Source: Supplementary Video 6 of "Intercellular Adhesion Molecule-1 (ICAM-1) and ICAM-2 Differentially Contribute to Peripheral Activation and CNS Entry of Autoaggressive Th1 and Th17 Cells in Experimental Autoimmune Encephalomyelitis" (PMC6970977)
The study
The authors ask what the adhesion molecules ICAM-1 and ICAM-2 do in the activation of myelin-specific CD4+ T cells and in their interaction with blood vessels of the central nervous system in EAE, a mouse model of multiple sclerosis.

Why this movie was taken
It shows the mutant condition, an anaesthetised C57BL/6J mouse lacking ICAM-1 and ICAM-2, at EAE onset (day 11 post-immunization). In vitro polarized Th1 and Th17 cells were dye-labelled, mixed 1:1 and infused through the carotid artery; imaging began about 15 min later. Two-photon imaging of cervical spinal cord post-capillary venules: 10 z-planes 4 µm apart, depth 94 µm, every 20 s, clock 00:00 to 19:20 (min:s). Red-brown: vessel endothelium (anti-endoglin antibody). Green (CMFDA) and blue (CMAC): T cells; the matching figure gives green Th1, blue Th17, but dyes were swapped between experiments, so this is not certain. Scale bar length not certain (40 µm in the related figure).

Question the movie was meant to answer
How do the labelled T cells behave inside these vessels over time, and do the two types differ?

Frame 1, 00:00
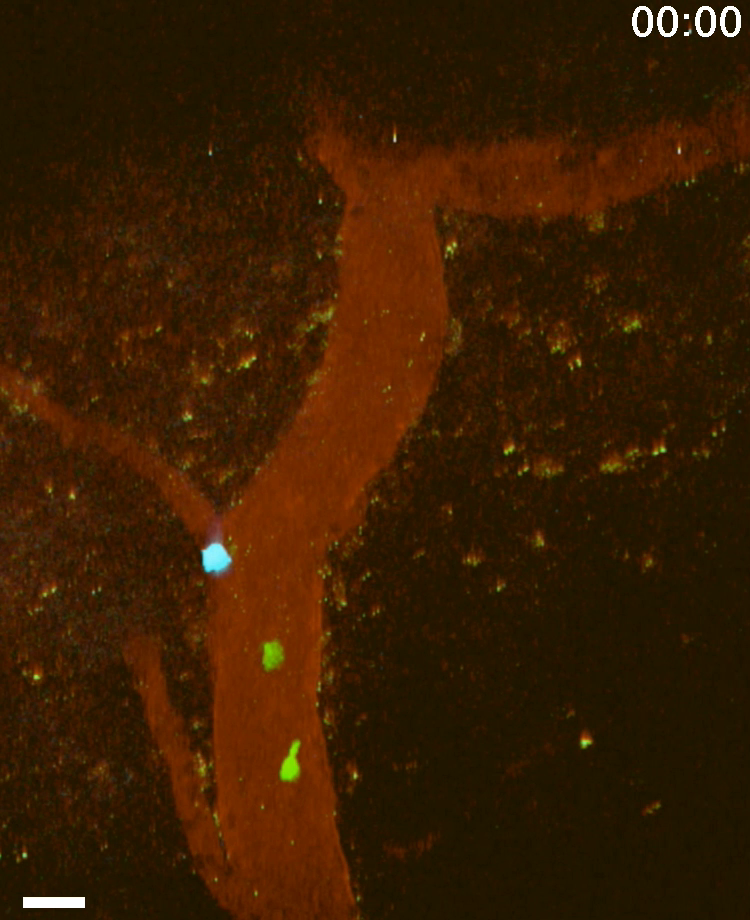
The post-capillary venules of the spinal cord are the main site where activated T cells leave the blood in EAE. Here one wide venule, outlined by anti-endoglin on its endothelium, connects with narrower branches. Normally a T cell slowed by the flow-exposed wall arrests through its integrins: α4β1 binds VCAM-1 and LFA-1 binds ICAM-1 and ICAM-2. Work on the blood-brain barrier shows that the LFA-1 ligands then support polarization and crawling, often against flow, until the cell finds a place to cross. This mouse lacks both ICAMs, so the movie tests what contact remains and whether Th1 and Th17 cells depend on them differently.

About 15 minutes after infusion, few T cells occupy this segment. One CMAC-labelled cell sits where a side branch joins the venule, and two CMFDA-labelled cells lie within the venule's outline. Their sharp shapes suggest they are held at the wall, probably through α4β1–VCAM-1, since freely flowing cells would blur or vanish within a scan. One CMFDA cell is compact; the other has a body and a narrow extension, which could be a polarized cell's tail or a tether stretched by flow. A single frame cannot show crawling, flow direction or a subset difference.

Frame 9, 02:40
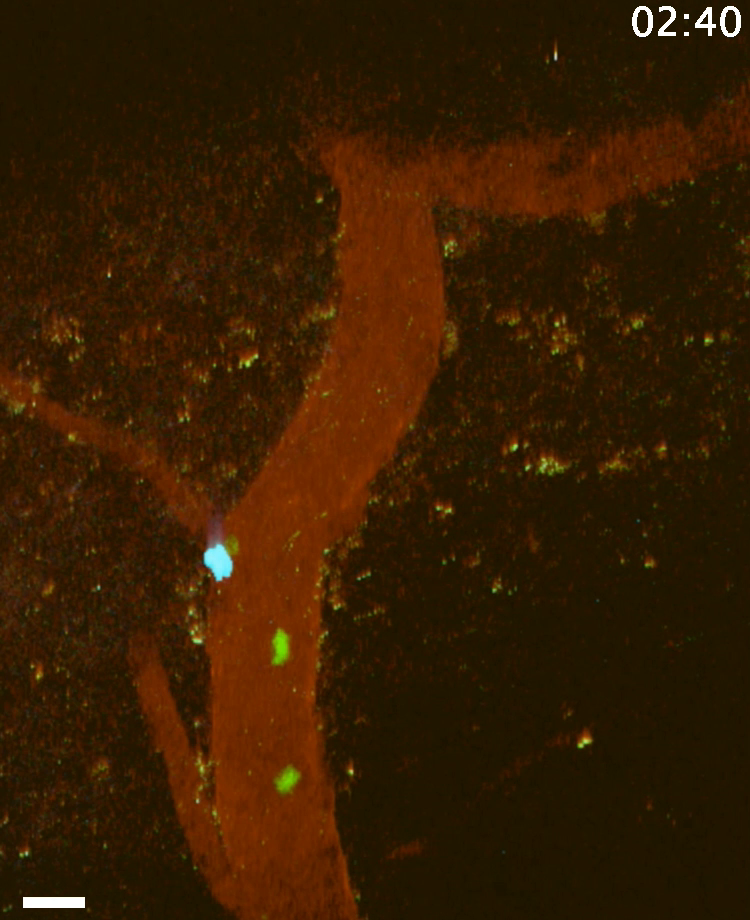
The T cells stay bound without ICAM-1 and ICAM-2, so another adhesion pathway must be resisting flow, most likely α4β1 on endothelial VCAM-1. All three cells remain near their starting places for 160 seconds, and none detaches or crosses the wall.

Held is not passive, though. The upper CMFDA cell spreads across the vessel, then by about 02:20 lies lengthwise, while its centre shifts less than a cell length. The lower cell slides just over half a cell diameter away from the branch point within 40 seconds, then holds. Its narrow extension is still present at 00:40 and 01:20, shorter and merging with a lengthened body, and is drawn in by about 02:00. That fits a tail retracting over a minute or more better than a tether snapping; the cell's dimming at 00:20 and 01:00 reverses each time and is probably a depth effect. Such reshaping suggests an active cytoskeleton without sustained crawling, as expected if LFA-1 has lost its main endothelial ligands, but the interval is too short to conclude that.

The CMAC cell also reshapes slightly at the branch point. A faint CMFDA signal beside it, barely visible at the start, may be a fourth cell, so the subsets cannot yet be distinguished.

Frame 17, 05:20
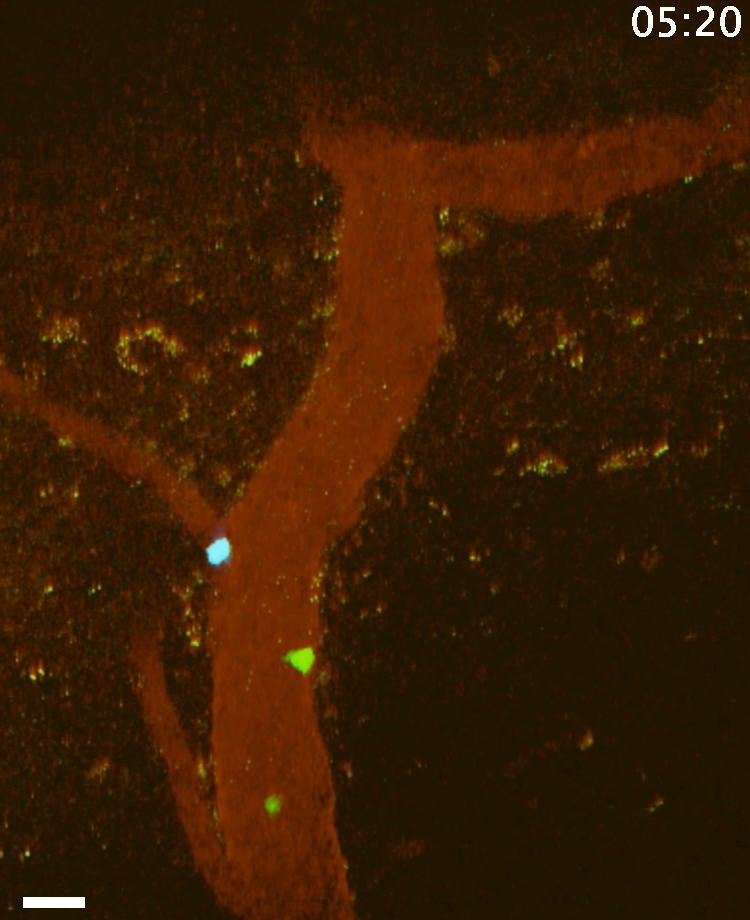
The CMFDA-labelled cells now begin to travel, so losing ICAM-1 and ICAM-2 has not abolished slow movement along the wall. From about 04:00 the upper cell shifts toward the side of the venule, reaching its edge by 05:20 with a broad side facing that edge and a narrow point behind. That shape fits an actin-driven front and a contracting rear, probably gripping through α4β1 on VCAM-1. It remains at the vessel outline, with no evidence that it has crossed.

The lower cell stretches across the vessel by 03:40, then shifts about a cell diameter farther from the branch point. It almost fades at 04:20, is fully bright at 04:40 and dims again at 05:00, so the tissue is probably moving in depth around a cell that stays attached; crawling and slipping with flow cannot be separated.

The CMAC cell lengthens at the branch point until 04:20, then becomes compact by 05:20, with its outline reduced by about a third. That is consistent with rounding up, and it stays anchored. The faint streak on one side of it is not good evidence of a cell process, because it keeps one direction whatever the cell's shape and its length flickers between scans, as optical smear would. The faint neighbouring CMFDA signal is no longer discernible, though the bright CMAC cell could hide it. One CMAC cell cannot establish a subset difference.

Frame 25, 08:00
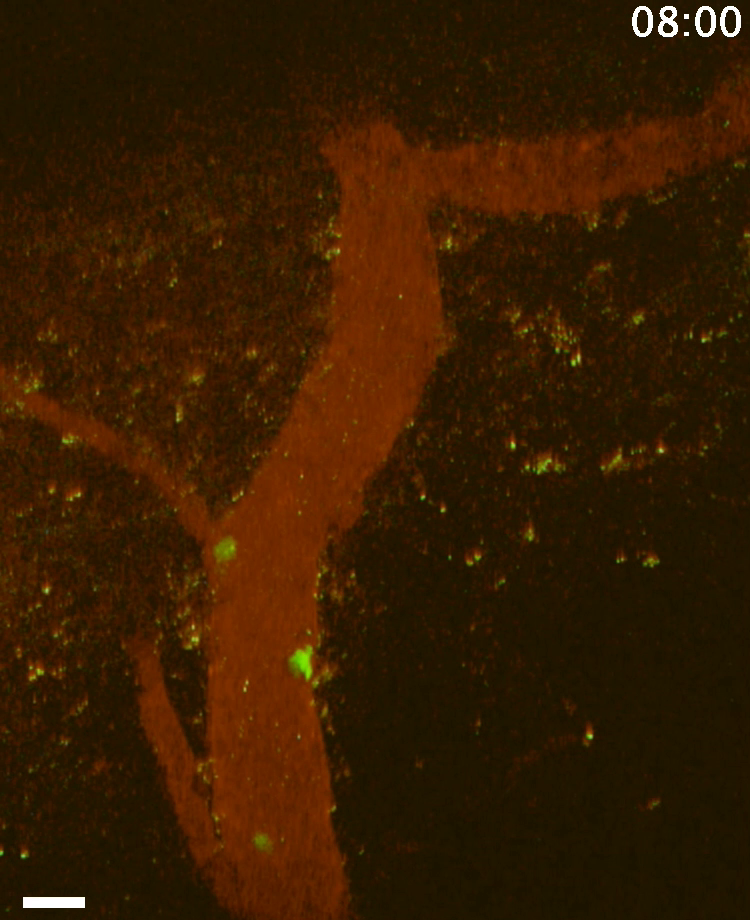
The CMAC cell has probably detached, showing that adhesion without ICAM-1 and ICAM-2 can hold a T cell for minutes and then fail suddenly. It remains compact at the branch point until 06:40, when it lies slightly farther into the venule, and is absent at 07:00. Nearby vessel and CMFDA cells are visible in that scan, so focus loss is unlikely. Most likely its last α4β1–VCAM-1 bonds gave way and flow carried it off. Crossing the wall would be slower and should leave a labelled cell outside.

Its departure exposes a faint CMFDA signal that persists to 08:00, so the suspected fourth cell was probably real and hidden beside it. The upper CMFDA cell keeps reshaping at the venule edge without net travel. At 07:00 alone, three small CMFDA spots, each under half a cell across, line up along the wall just beyond it. They are probably one small labelled body sliding past and caught repeatedly during the scan, although fragments shed by the upper cell would look similar.

The lower cell moves just over one cell diameter farther from the branch point, mostly between 06:00 and 07:40, a pace compatible with crawling or slow slipping. It almost vanishes at 06:40 and 07:20 and recovers each time, so it is still attached and shifting in and out of the imaged depth. One lost CMAC cell does not establish a subset difference.

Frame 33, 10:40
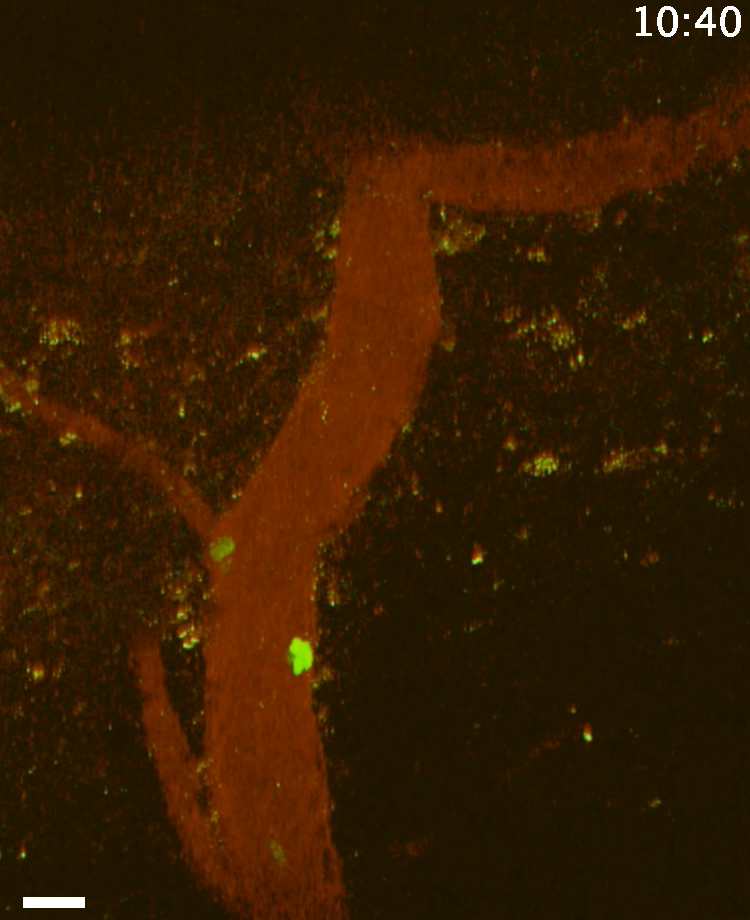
The upper CMFDA cell stays anchored at the venule edge while it reshapes. It lengthens along the wall, rounds up, becomes a spindle and then turns lobed, with its centre almost fixed and no sign of crossing. Its cytoskeleton is active, but little of that activity becomes travel. One explanation is that α4β1–VCAM-1 bonds hold it while lost LFA-1 contacts leave too little traction for crawling; a wild-type cell can also pause, so this stays a guess.

The lower CMFDA cell hardly moves until about 09:20, then shifts less than a cell diameter, partly sideways, slower than in the previous interval. It therefore moves in bouts.

This cell disappears completely at 10:00 and is bright again by 10:20, while the branch-point CMFDA cell nearly vanishes at 10:20 and returns in place by 10:40 as the lower cell dims. Across the interval one tends to fade as the other brightens, which suggests small depth shifts of the tissue, not detachment and rebinding. Similar shifts could have hidden the CMAC cell, but it stays absent even when its neighbour is clear, so detachment remains likely. With no CMAC cell left, the types cannot be compared.

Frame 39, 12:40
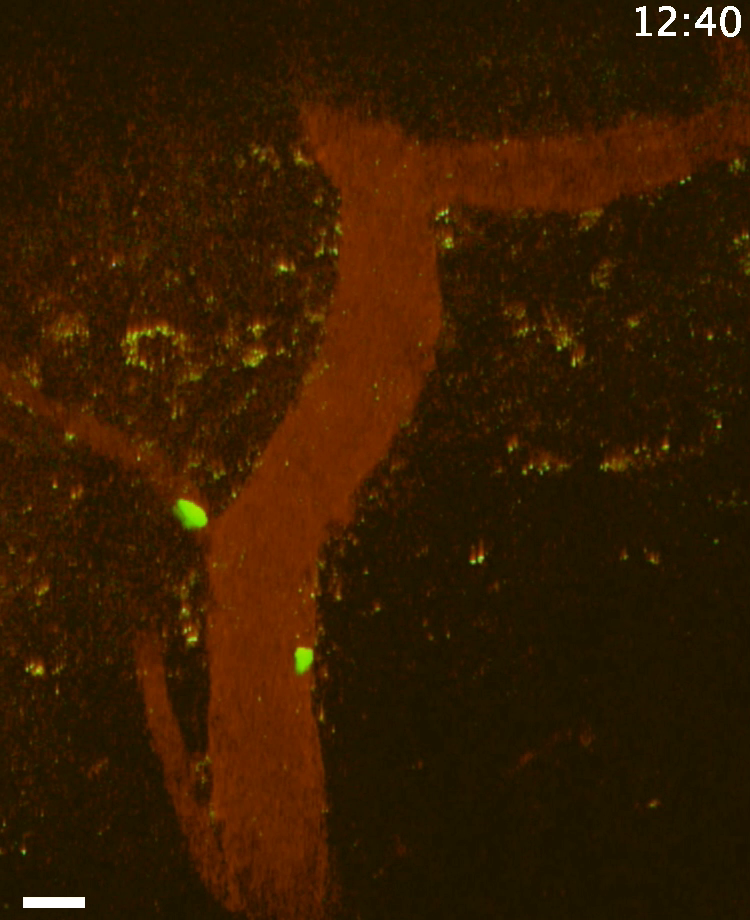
A newly arrived CMFDA-labelled T cell stops in the side branch just before it joins the venule, so an endothelium without ICAM-1 and ICAM-2 can still capture cells quickly. Absent at 10:40, it is doubled and streaky at 11:00, as if moving during the scan, moves slightly toward the junction by 11:20, then holds its position, compact, to 12:40. α4β1 binding to VCAM-1 could explain so rapid an arrest, but the cell is about as wide as this narrow branch, so partial mechanical lodging is also possible. It is not the older branch-point cell, which remains visible beside it.

That older cell fades gradually and is gone by 12:40. The lower CMFDA cell, already dim, is missing from 11:00 onward. Changes in the visible vessel top suggest depth shifts, so neither loss proves detachment.

The venule-edge cell becomes smaller and more compact in place, through rounding or partly leaving the imaged depth; no labelled body appears outside. No CMAC cell arrives, so the types still cannot be compared.

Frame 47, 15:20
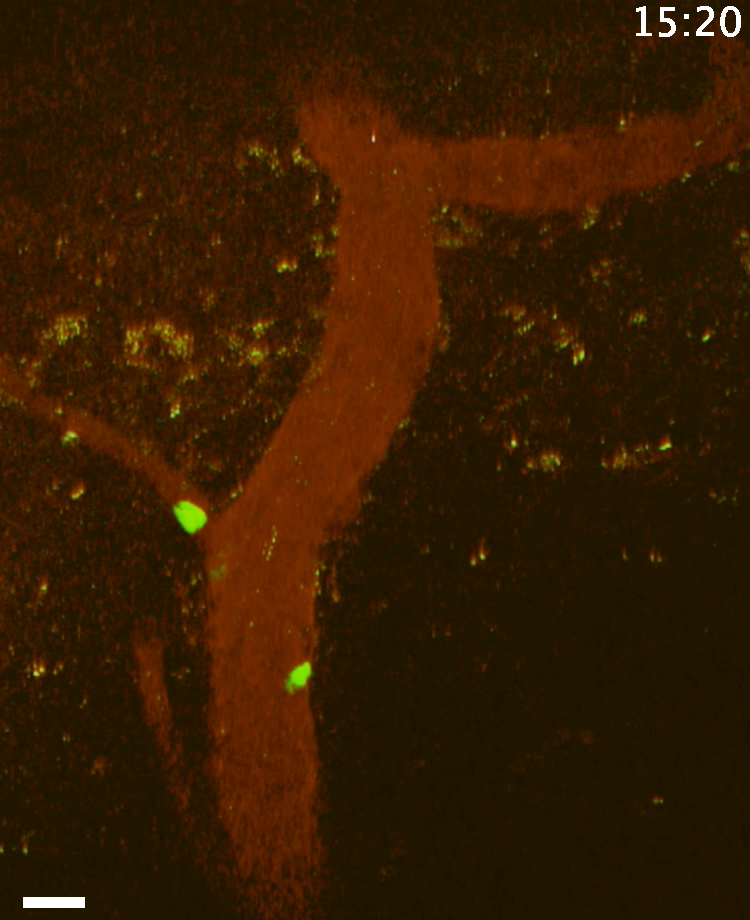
The T cells remain held on endothelium lacking ICAM-1 and ICAM-2, while creeping only slightly. The newly arrived CMFDA cell has now stayed in the side branch for about four minutes, changing shape a little without entering the venule. That is a lasting arrest, but it fits either α4β1-dependent adhesion or lodging in the narrow branch.

The venule-edge cell moves about half a cell length farther along the wall, mainly between 13:40 and 14:20, ending with a dimmer extension toward the lumen. Reshaping still far exceeds travel, probably because too little traction reaches the wall, though slow slipping remains possible.

A faint CMFDA signal returns at the branch point at 13:00, so the older cell's disappearance by 12:40 was a depth effect, not detachment. A second faint signal appears about half a cell diameter or more farther along the wall at 13:40. At 14:20 the two run together as one long shape; the nearer alone shows at 14:40 and the farther alone at 15:00 and 15:20. One cell would have to jump back and forth, so two attached cells seen in turn as the imaged depth shifts is more likely. The lower CMFDA cell stays missing, no labelled cell visibly crosses, and no CMAC cell appears, so a subset comparison remains impossible.

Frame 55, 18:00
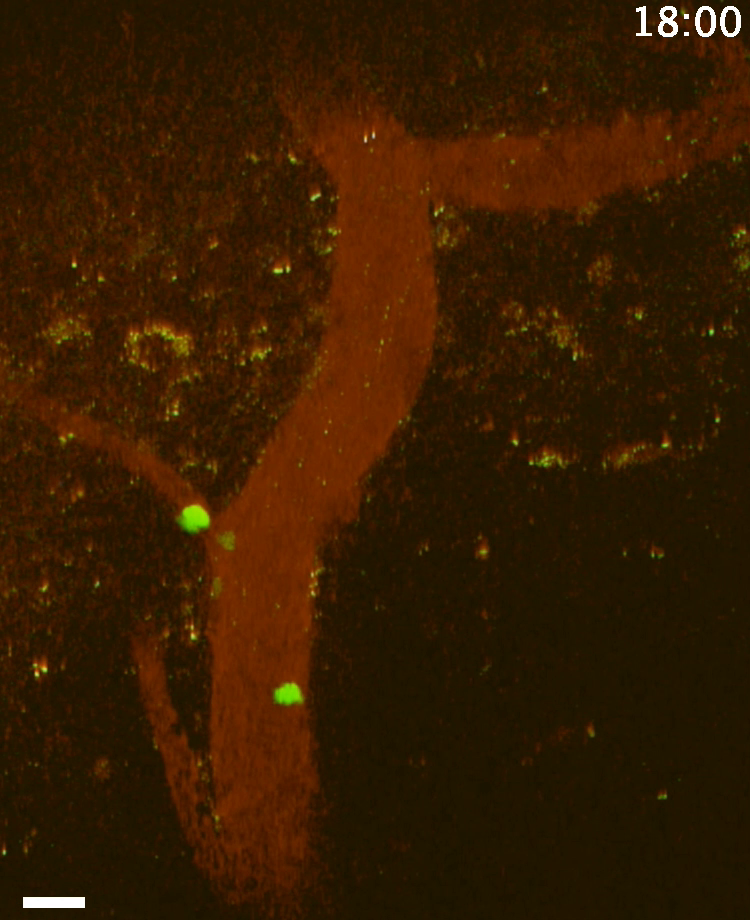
The venule-edge CMFDA cell finally turns reshaping into a short step, so a T cell can still break and renew wall contacts without ICAM-1 and ICAM-2. It is compact at the edge at 15:40; by 16:20 its body has moved lumenward and away from the branch point, with a thin tail still pointing to its old site. The tail is gone by 16:40. That sequence suggests a lagging rear bond, probably α4β1–VCAM-1, that let go, though drag by flow could look similar. The cell then stretches across the vessel and rounds up with little travel, ending under one cell length away.

The side-branch cell holds for seven minutes, becoming rounder; its dimming at 16:40 reverses and is probably a depth effect.

Two faint CMFDA cells are now clearly separate at and just beyond the branch point, and they move apart. The gap between their centres grows from just over one cell diameter at 16:20 to nearly two at 18:00, mostly because the farther one creeps along the wall away from the branch point. Tissue shift cannot change that gap much, so adherent cells still move slowly here by crawling or slipping. No labelled cell visibly crosses, and no CMAC cell appears for comparison.

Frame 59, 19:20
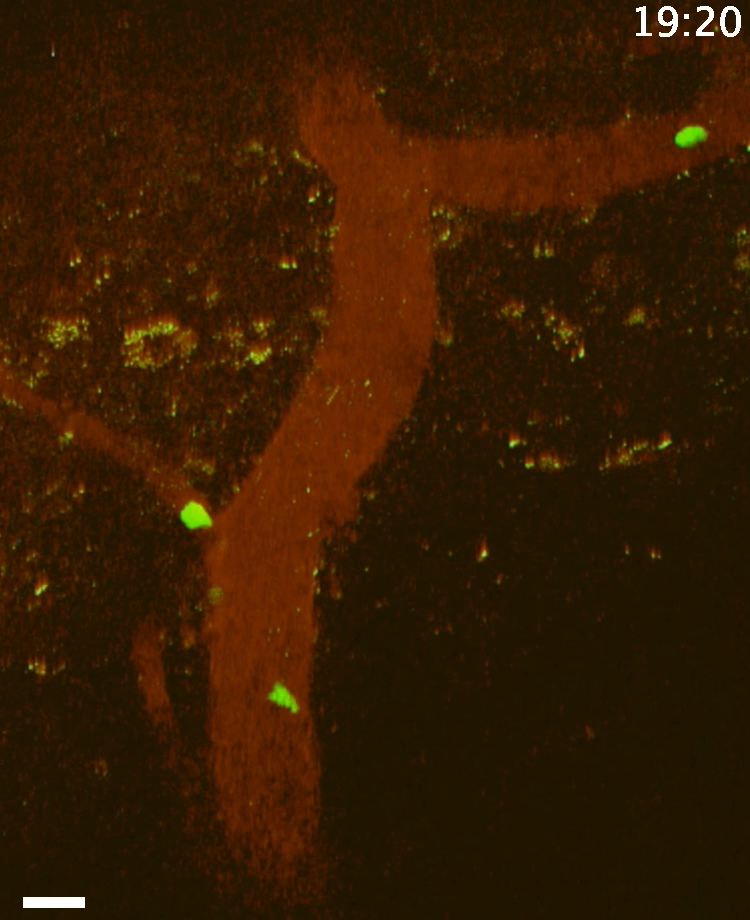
Endothelium lacking ICAM-1 and ICAM-2 catches another T cell, and this one makes the case for adhesion stronger. A CMFDA-labelled cell, absent at 18:00, appears in the wide branch at 18:20 and stays there through 19:20, changing from an irregular to a smoother oval shape. Because this branch is several cells wide, lodging is unlikely. Rapid α4β1–VCAM-1 binding probably holds the cell, although one minute does not show how long the bond lasts.

The side-branch cell has now held for about eight minutes. The venule-edge cell goes from round to tapered with little travel, so its cytoskeleton remains active. The two faint CMFDA cells are seen together again at 18:20 and 19:00, now just over two cell diameters apart, so they continue to separate slowly; the one nearer the branch point comes and goes as the imaged depth shifts.

No labelled cell has visibly crossed the wall, but 19 minutes is short for crossing. Only one CMAC cell was ever seen, so this movie cannot separate Th1 from Th17, and judging the cost of losing both ICAMs requires the wild-type companion.

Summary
Activated T cells in EAE must hold onto spinal-cord venule endothelium against flow before they can crawl and cross. LFA-1 normally grips ICAM-1 and ICAM-2 for crawling, while α4β1 binds VCAM-1. Without both ICAMs, T cells still arrest here, probably through α4β1–VCAM-1, though the movie does not show the molecules.

Two CMFDA cells and one CMAC cell are held at 00:00. The CMAC cell stays at the branch point until 06:40 and is gone by 07:00, probably detached. The upper CMFDA cell reaches the venule edge by 05:20, reshapes there, makes a short step around 16:20 and is still present at 19:20, about two cell diameters from its start. The lower one flickers with depth from the start, covers about three diameters in bouts, and is missing from 11:00, perhaps through a depth shift. New CMFDA cells stop in the side branch at 11:00–11:20, holding about eight minutes, and in the wide branch from 18:20 through 19:20. Two faint CMFDA cells near the branch point come and go with depth and separate slowly from 16:20. No cell visibly crosses.

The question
The movie answers partly. Without ICAM-1 and ICAM-2, T cells can arrest for minutes (00:00–06:40 and 11:20–19:20), reshape vigorously and move slowly in bouts (04:00–05:20, 06:00–07:40, 15:40–16:40). One probably lets go at 07:00. The most mobile cell covers roughly 3 µm per minute net, if a T cell is 10–12 µm wide, below the 8–15 µm per minute called crawling in this preparation (PMC5387098). Crawling is not cleanly separable from slipping, and crossing is not seen.

It does not answer whether the types differ: only one CMAC cell appears, against several CMFDA cells, and the dye assignment is uncertain. In the wild-type companion, cells of both dyes stay, and some crawl about seven cell diameters in nine to eleven minutes while others stay put. That fits poorer crawling without the ICAMs, but it is one movie each; many cells must be tracked.

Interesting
First, three CMFDA cells in the main venule (upper, lower and the farther faint one) all shift away from the branch point. The acute angles at which branches join suggest flow runs that way, so ICAM loss may leave cells drifting downstream. In vitro, CD4+ T cells migrate upstream on ICAM-1 but downstream on VCAM-1 alone (PMC6527389), and wild-type cells here move in both directions. Confidence is low, with few cells and unseen flow direction. Tracer beads and wild-type tracking would test it.

Second, several cells lodge around the same junction (00:00, 10:40, 15:20). Disturbed flow, local VCAM-1 or narrowing could trap them there. The clustering is clear but could be chance. Mapping arrests over many venules, with VCAM-1 staining and α4 blockade, would separate these.

Third, granular signal outside the vessel, including a ring-like cluster (05:20, 15:20, 19:20), stays in place. It might mark autofluorescent phagocytes or antibody uptake. Confidence is low; uninjected controls, spectral imaging and macrophage markers would help.

